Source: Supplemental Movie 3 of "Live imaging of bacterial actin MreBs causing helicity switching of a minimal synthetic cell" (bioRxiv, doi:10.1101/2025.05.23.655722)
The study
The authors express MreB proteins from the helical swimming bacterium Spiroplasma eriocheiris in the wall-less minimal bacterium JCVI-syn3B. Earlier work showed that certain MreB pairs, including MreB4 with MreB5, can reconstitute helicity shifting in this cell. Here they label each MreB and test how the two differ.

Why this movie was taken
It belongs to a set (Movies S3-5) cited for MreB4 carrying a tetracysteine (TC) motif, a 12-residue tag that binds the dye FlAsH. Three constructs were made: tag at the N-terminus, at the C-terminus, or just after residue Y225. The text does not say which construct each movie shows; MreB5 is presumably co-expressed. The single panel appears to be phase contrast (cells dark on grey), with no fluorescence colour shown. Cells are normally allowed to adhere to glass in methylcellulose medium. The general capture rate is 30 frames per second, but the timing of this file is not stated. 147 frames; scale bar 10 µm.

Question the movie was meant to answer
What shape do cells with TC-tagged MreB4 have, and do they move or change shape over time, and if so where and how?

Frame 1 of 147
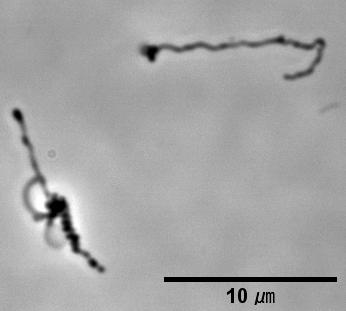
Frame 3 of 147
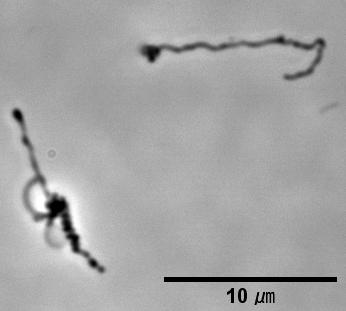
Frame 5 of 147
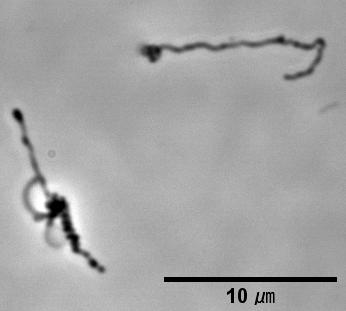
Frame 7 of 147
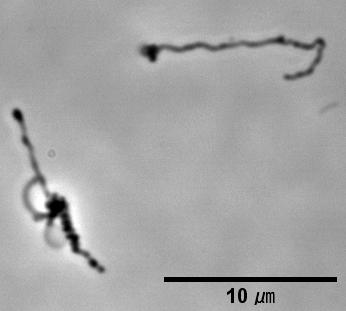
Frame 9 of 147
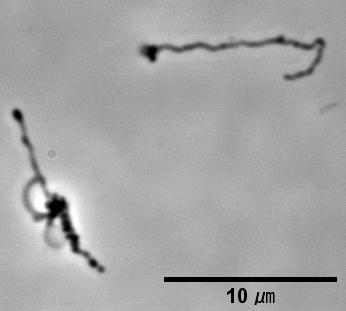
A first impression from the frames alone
The terminal body beats like a clock, which an equilibrium flexible tip cannot do. The kymograph shows 18 openings through the whole file, roughly every 8 frames, with intervals varying by only about a twelfth. A flexible end at equilibrium in a viscous fluid should show decaying, non-oscillating correlations, so a repeating beat implies energy input. The scatter may also allow a cost estimate without frame rate or viscosity. If the tip acts as a steady, overdamped one-way cycle, the thermodynamic uncertainty relation gives a floor of about 2/CV², near 290 kT per cycle. At an assumed 20 kT per ATP, that is at least about 14 ATP. The estimate weakens if reversals are real, because the relation applies to net cycling. A minimal cell has no flagellar motor, so an MreB-driven oscillator is a plausible but unproven source.

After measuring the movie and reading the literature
One cell tip beats steadily about every eight frames
In one synthetic cell carrying a tagged bacterial actin, a lump about 1 µm across at the end of a nearly still thread flips between two postures every 8.3 frames for the whole clip, more regularly than thermal jiggling would allow; its cause was not tested, and none of the other 47 cell pieces measured in the three related movies did the same.

What cannot be answered comes first: nothing here tests what drives this motion. There is no inhibitor, energy depletion, fixed cell, parent strain or faster film of this tip, and the paper does not say which tagged construct Movie S3 shows.

What is seen is one lively body. At the left end of a thread over 10 µm long, a lump about 1 µm across flips between a compact dark posture and a wider, paler one for all 147 frames. About 17 cycles have a mean period of 8.3 frames. One narrow spectral peak holds 79% of the variation, against 56-64% at the 99.9th percentile of random processes. The rhythm persists: autocorrelation is 0.70 after one period and 0.62 after seven. Dwell times vary by 17-25%, where random hopping would give about 100%. Frames are not repeated, and the second cell and background do not follow the beat.

It is one case. Of 48 dark segments in the three tagged-MreB4 movies, 1 passes (1 of 10 in S3, 0 of 31 in S4, 0 of 7 in S5). A planted copy of the beat is recovered reliably in S5 but, when faint, only 31% of the time in the short S4. Untagged motile cells in S1 have one weaker, intermittent spot near 8.5 frames, too little to count as a repeat.

Several results go against the stronger wording. Interval scatter is 10-17%, not a twelfth. A stricter single-bin spectral test passes only narrowly (0.425 against 0.396). Adjacent intervals are anticorrelated, so sampling error contributes, and the thread follows the tip weakly (correlations 0.24-0.28). Four of 17 cycles turn the other way, so one-way cycling and the proposed energy floor are not supported; estimates run from about 90 to 600 kT.

The qualitative point stands for this body: an overdamped object at equilibrium should not ring, so energy enters. MreB4-MreB5 is the likeliest source, by inference. The plasmids carry both genes, partly bound synthetic cells with Spiroplasma genes rotate free parts, and the published version reports 'repeated winding motion' in 5 of about 500 Y225-tagged cells. Against it, S4 and S5 show no such beat, and if S3 were the N-terminal construct the authors score it immotile. A small attached neighbour is also possible.

So the movement is known in kind; what is new is its measured regularity in one body. Many Y225-tagged cells, filmed faster before and after A22 and after fixation, would decide it.

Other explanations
1. One-way rotation of an asymmetric body rather than two-state flipping: a different kinematic reading of the same active cause, not separated. PC1-PC2 circulation p=0.019, but 4 of 17 cycles turn the other way.
2. Flow-driven flutter or an active neighbour overlapping the body, about 18%: the other 9 segments of S3 do not share the beat, which argues against global flow; the body has several lobes, so a separate attached small cell is not excluded.
3. Aliasing of a faster beat, about 10% for the period, not the activity: intermediate frames exist and postures are sharp, but exposure and file timing are not stated.
4. Thermal hopping between two postures, under 3%.
5. Stage, focus, lamp or repeated frames, under 2%.

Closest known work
NEAREST: PMC13310577 (opened), published version of this study: 5 of about 500 Y225-TC cells moved with 'repeated winding motion', no helicity or kink. Left as new: a period and regularity for one body, with the rest of the S3-5 segments negative.
PMC9710875 (opened): partly bound syn3B cells with seven Spiroplasma genes rotate a free part with some reversals; helix rotation 11.6±4.8/s, about three times the 3.6 Hz here if 30 fps holds; MreB4-5 alone gives movement. Differs: untagged proteins; no clock-like regularity in passages read.
PMC9663586 (opened): MreB-driven kinks in Mycoplasma capricolum start 'irregularly'.
PMC13310574 (opened): some MreB pairs 'undulate in place'; swimming Spiroplasma starts a kink when the leading one is about to reach the cell end.
PMC8432965 (opened): kink intervals in swimming Spiroplasma.
PMC7616081, PMC6458151 (not opened; search text only): beat noise and dissipation methods in other systems.

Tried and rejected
Global jitter and lamp/focus; repeated frames or looping in S3; random two-state switching. Beat carried along the thread: mostly within noise, but positions 206 and 286 slightly exceed a white-noise 99% limit (0.086 vs 0.074 px; 0.040 vs 0.028 px), so a weak mechanical coupling may exist. Strong S1 periodicity in '5 Pnat', '4 Pspi' and '4 Pnat' was an 89-frame loop. Thermodynamic cost rejected as a number: measured CVs give 2/CV² of about 90-220 kT; phase-variance growth (0.0055 to 0.022 cycles² from one to six cycles) suggests about 600 kT; one-way, steady autonomous cycling is required and unproven. Naive drag for a 0.3-0.5 µm sphere at 3.6 Hz and 5-30 mPa s, all assumed, is about 120-3,300 kT per cycle, so the bound adds little.

